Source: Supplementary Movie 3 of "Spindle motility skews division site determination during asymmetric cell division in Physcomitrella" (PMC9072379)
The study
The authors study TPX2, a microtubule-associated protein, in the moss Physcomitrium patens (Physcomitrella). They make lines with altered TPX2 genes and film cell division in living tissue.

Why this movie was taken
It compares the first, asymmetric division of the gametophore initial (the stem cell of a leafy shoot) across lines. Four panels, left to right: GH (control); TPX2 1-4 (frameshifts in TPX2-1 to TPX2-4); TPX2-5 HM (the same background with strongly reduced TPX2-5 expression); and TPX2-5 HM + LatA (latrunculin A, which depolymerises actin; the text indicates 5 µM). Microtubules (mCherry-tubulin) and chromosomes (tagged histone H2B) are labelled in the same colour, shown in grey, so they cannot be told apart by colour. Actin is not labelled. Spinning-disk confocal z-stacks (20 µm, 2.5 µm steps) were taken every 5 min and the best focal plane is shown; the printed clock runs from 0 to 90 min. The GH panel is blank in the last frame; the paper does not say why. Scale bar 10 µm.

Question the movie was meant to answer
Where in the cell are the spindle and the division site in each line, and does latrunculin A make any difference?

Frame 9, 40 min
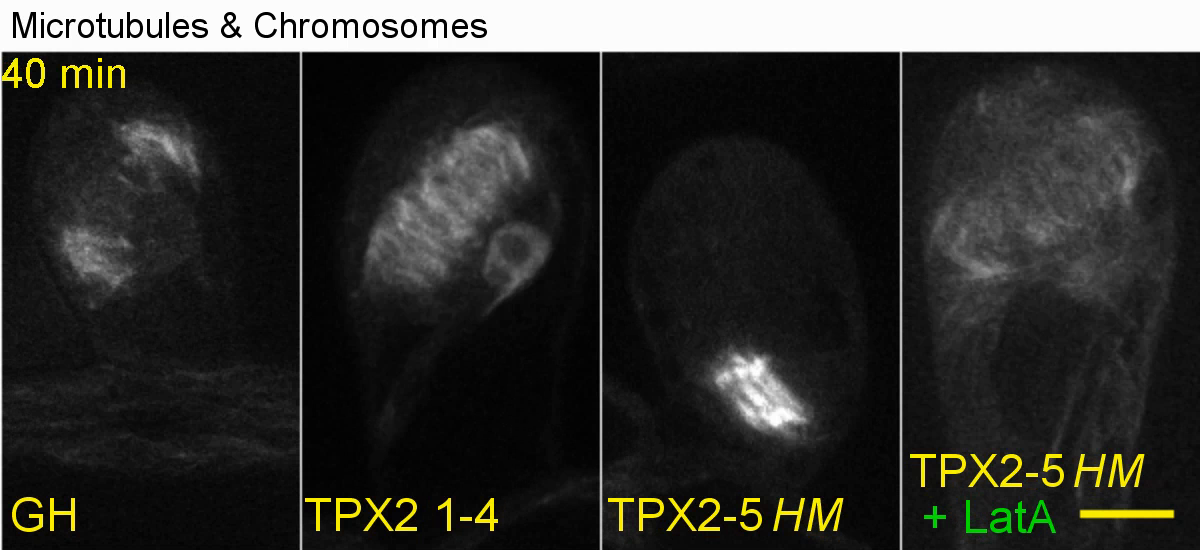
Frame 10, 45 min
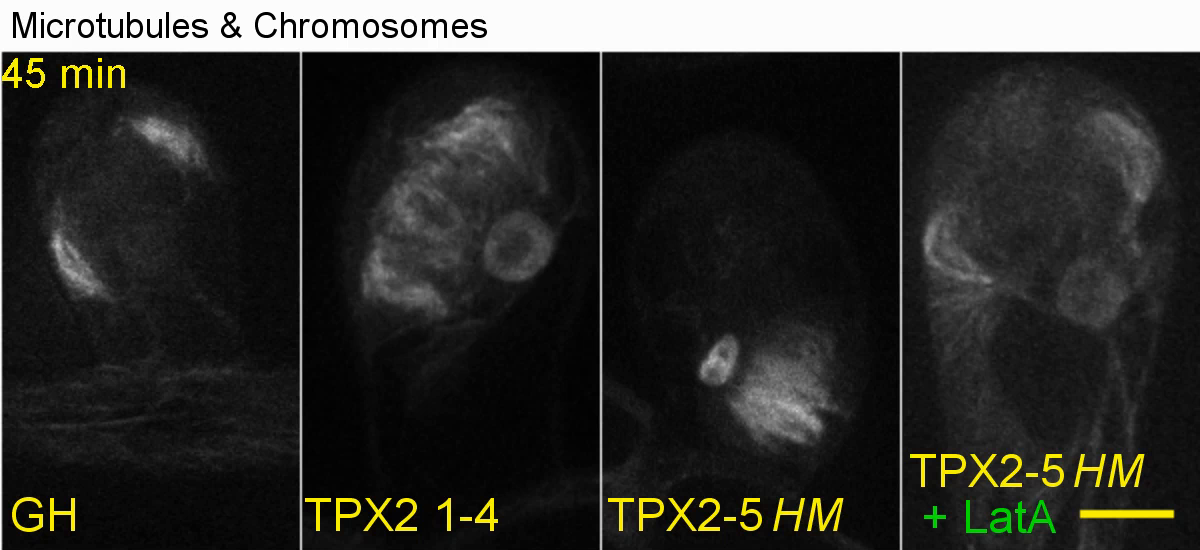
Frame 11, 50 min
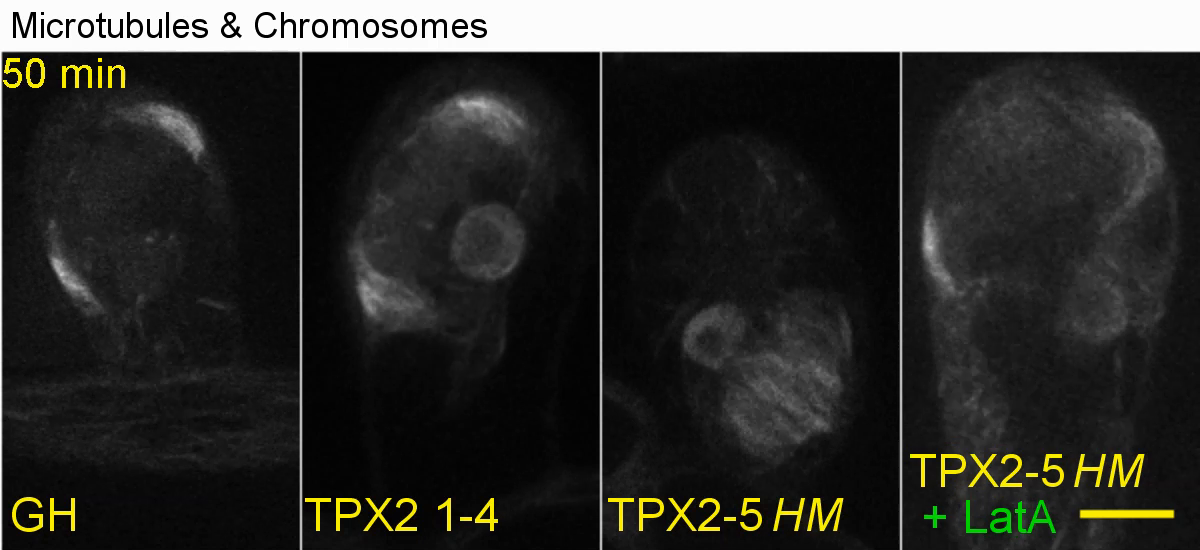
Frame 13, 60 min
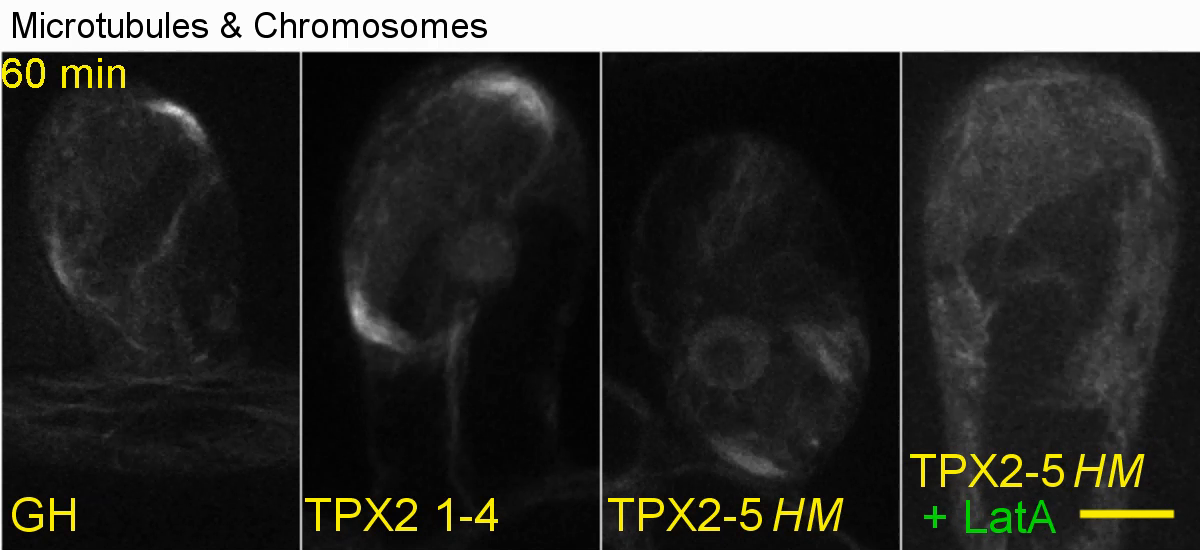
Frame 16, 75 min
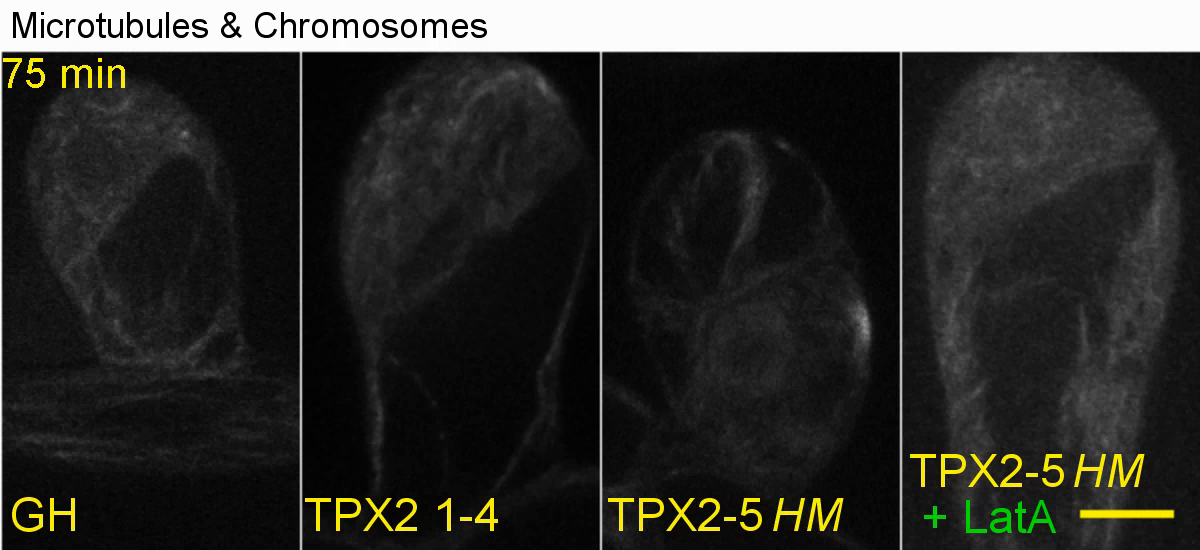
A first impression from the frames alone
Long post-division nuclear descent along a microtubule bundle in LatA. Seen: the basal nucleus leaves the division plane with a bright microtubule bundle running from it toward the cell base at 55 min, and the mass that probably contains it ends about 10 µm lower by 70 min. Inference: this transport may use microtubule motors and differ from the actin-sensitive spindle movement. The other cells show no clear equivalent in focus, so whether this is normal or drug-induced is unknown.

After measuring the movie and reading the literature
Lower daughter nucleus sinks despite latrunculin
In the one latrunculin-treated moss shoot stem cell filmed, the lower daughter nucleus moved about 11 µm toward the cell base after division; a comparable but slower descent in the untreated control suggests normal repositioning, and what drives it was not tested.

The untested part comes first. There is one LatA-treated cell, no matched untreated HM cell, no actin label in the treated cell and no removal of microtubules after telophase. Neither a drug effect nor a motor can be decided from these movies.

What is seen is clear. In 1 of 1 HM + LatA cells, the nucleus of the lower daughter leaves the division plane, descends 11.2 µm between 45 and 65 min and then stays put to 90 min. The right edge of the cell hardly moves, so this is not drift. The outline is poor at 60 min, where identity rests on continuity. A bright strand reaches from the nucleus toward the base at 55 min, one frame before the fastest step.

Is it normal? The untreated cells lean that way but are mixed. The GH nucleus can be followed by eye to the cell base, about 9 µm in 30 min; automatic tracking failed there. In Movie 5, two of three wild-type cells shift basally by 4-6.5 µm before their panels end, and the third moves 0.4 µm. The TPX2 1-4 nucleus goes slightly apically until it fades. So 3 of 5 assessable untreated cells show a basal shift, but only 1 of 5 a descent of similar length. The LatA nucleus is also faster than any of these, so the drug may change speed or extent. Ordinary repositioning remains my best explanation, at about 65%.

The driver is unknown. Strands existed below the division plane before the nucleus re-formed, and the long bright one is prominent in one frame. A dark, vacuole-like space opens behind the nucleus in LatA and GH, so it may be carried with the cytoplasm. In wild type, F-tractin strands join nucleus and base, so lost anchorage is possible too. The paper reports that 5 µM LatA stopped basal spindle motility in 20 of 20 cells; applying that to actin in this cell is inference.

The paper tracks spindles to anaphase onset and shows this cell only to +35 min. The passages read do not describe the later movement. Figs 4 and 8 were not opened. Kinesin-dependent nuclear positioning in moss is known by citation in PMC8298521; the primary paper was unavailable.

Verdict: a real movement in one treated cell, probably ordinary, cause untested. Treated and untreated HM cells with a separate nuclear marker, then brief oryzalin after telophase, would decide.

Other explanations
Percentages overlap and are judgement. 1) Carriage with cytoplasm and vacuole, about 40%. For: a dark vacuole-like space opens between plate and nucleus from 60 min in LatA, and a similar space appears in GH. Against: no vacuole label. 2) Drug-altered movement, for example lost actin anchorage, about 25%. For: faster than in untreated cells; F-tractin-labelled strands join the wild-type basal nucleus to the base. Against: GH descends without drug. 3) Residual actin, about 10%. Against: spindle motility was blocked at this dose in the paper's cells. 4) Focal-plane change or identity swap, about 8%. For: best plane chosen per frame, poor outline at 60 min. Against: steady positions and a stable end point. 5) Stage drift: rejected as main cause, since the right edge is stable and the plate stays in place by eye.

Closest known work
PMC9072379 (source, opened): same cells; actin-dependent basal spindle motility in the mutant; no nuclear descent in the parts read. Nearest for nuclear transport: PMC8298521 (opened, passages), which cites Yamada and Goshima 2018 for KCH kinesins in moss nuclear positioning; its own subject is protonemal gravitropism. Yamada and Goshima was not opened (a guessed identifier was not in the collection). PMC7961494 (opened, passages): nuclear guidance by actin and microtubules in protonemal branching, before division. PMC11708835 (opened, passages): kinesins and microtubule foci in moss tip growth. Left as new: descent of the basal daughter nucleus in a LatA-treated gametophore initial, in one cell.

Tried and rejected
Automatic GH track: failed (took the phragmoplast at 30-35 min, jumped at 60 min), replaced by by-eye positions. First tracking run gave no output. HM panel: apical nucleus tracked but contrast fell to 5.6-8.0 from 75 min, not used; its basal nucleus was not tracked, nor were the HM1 nuclei of Movie 5, so no untreated HM comparison was made. Duplicated frames in LatA: none (frame differences 5.5-17.5). Movies 4 and 6: no comparable basal nucleus seen. Nine literature searches returned no study of this nuclear descent.

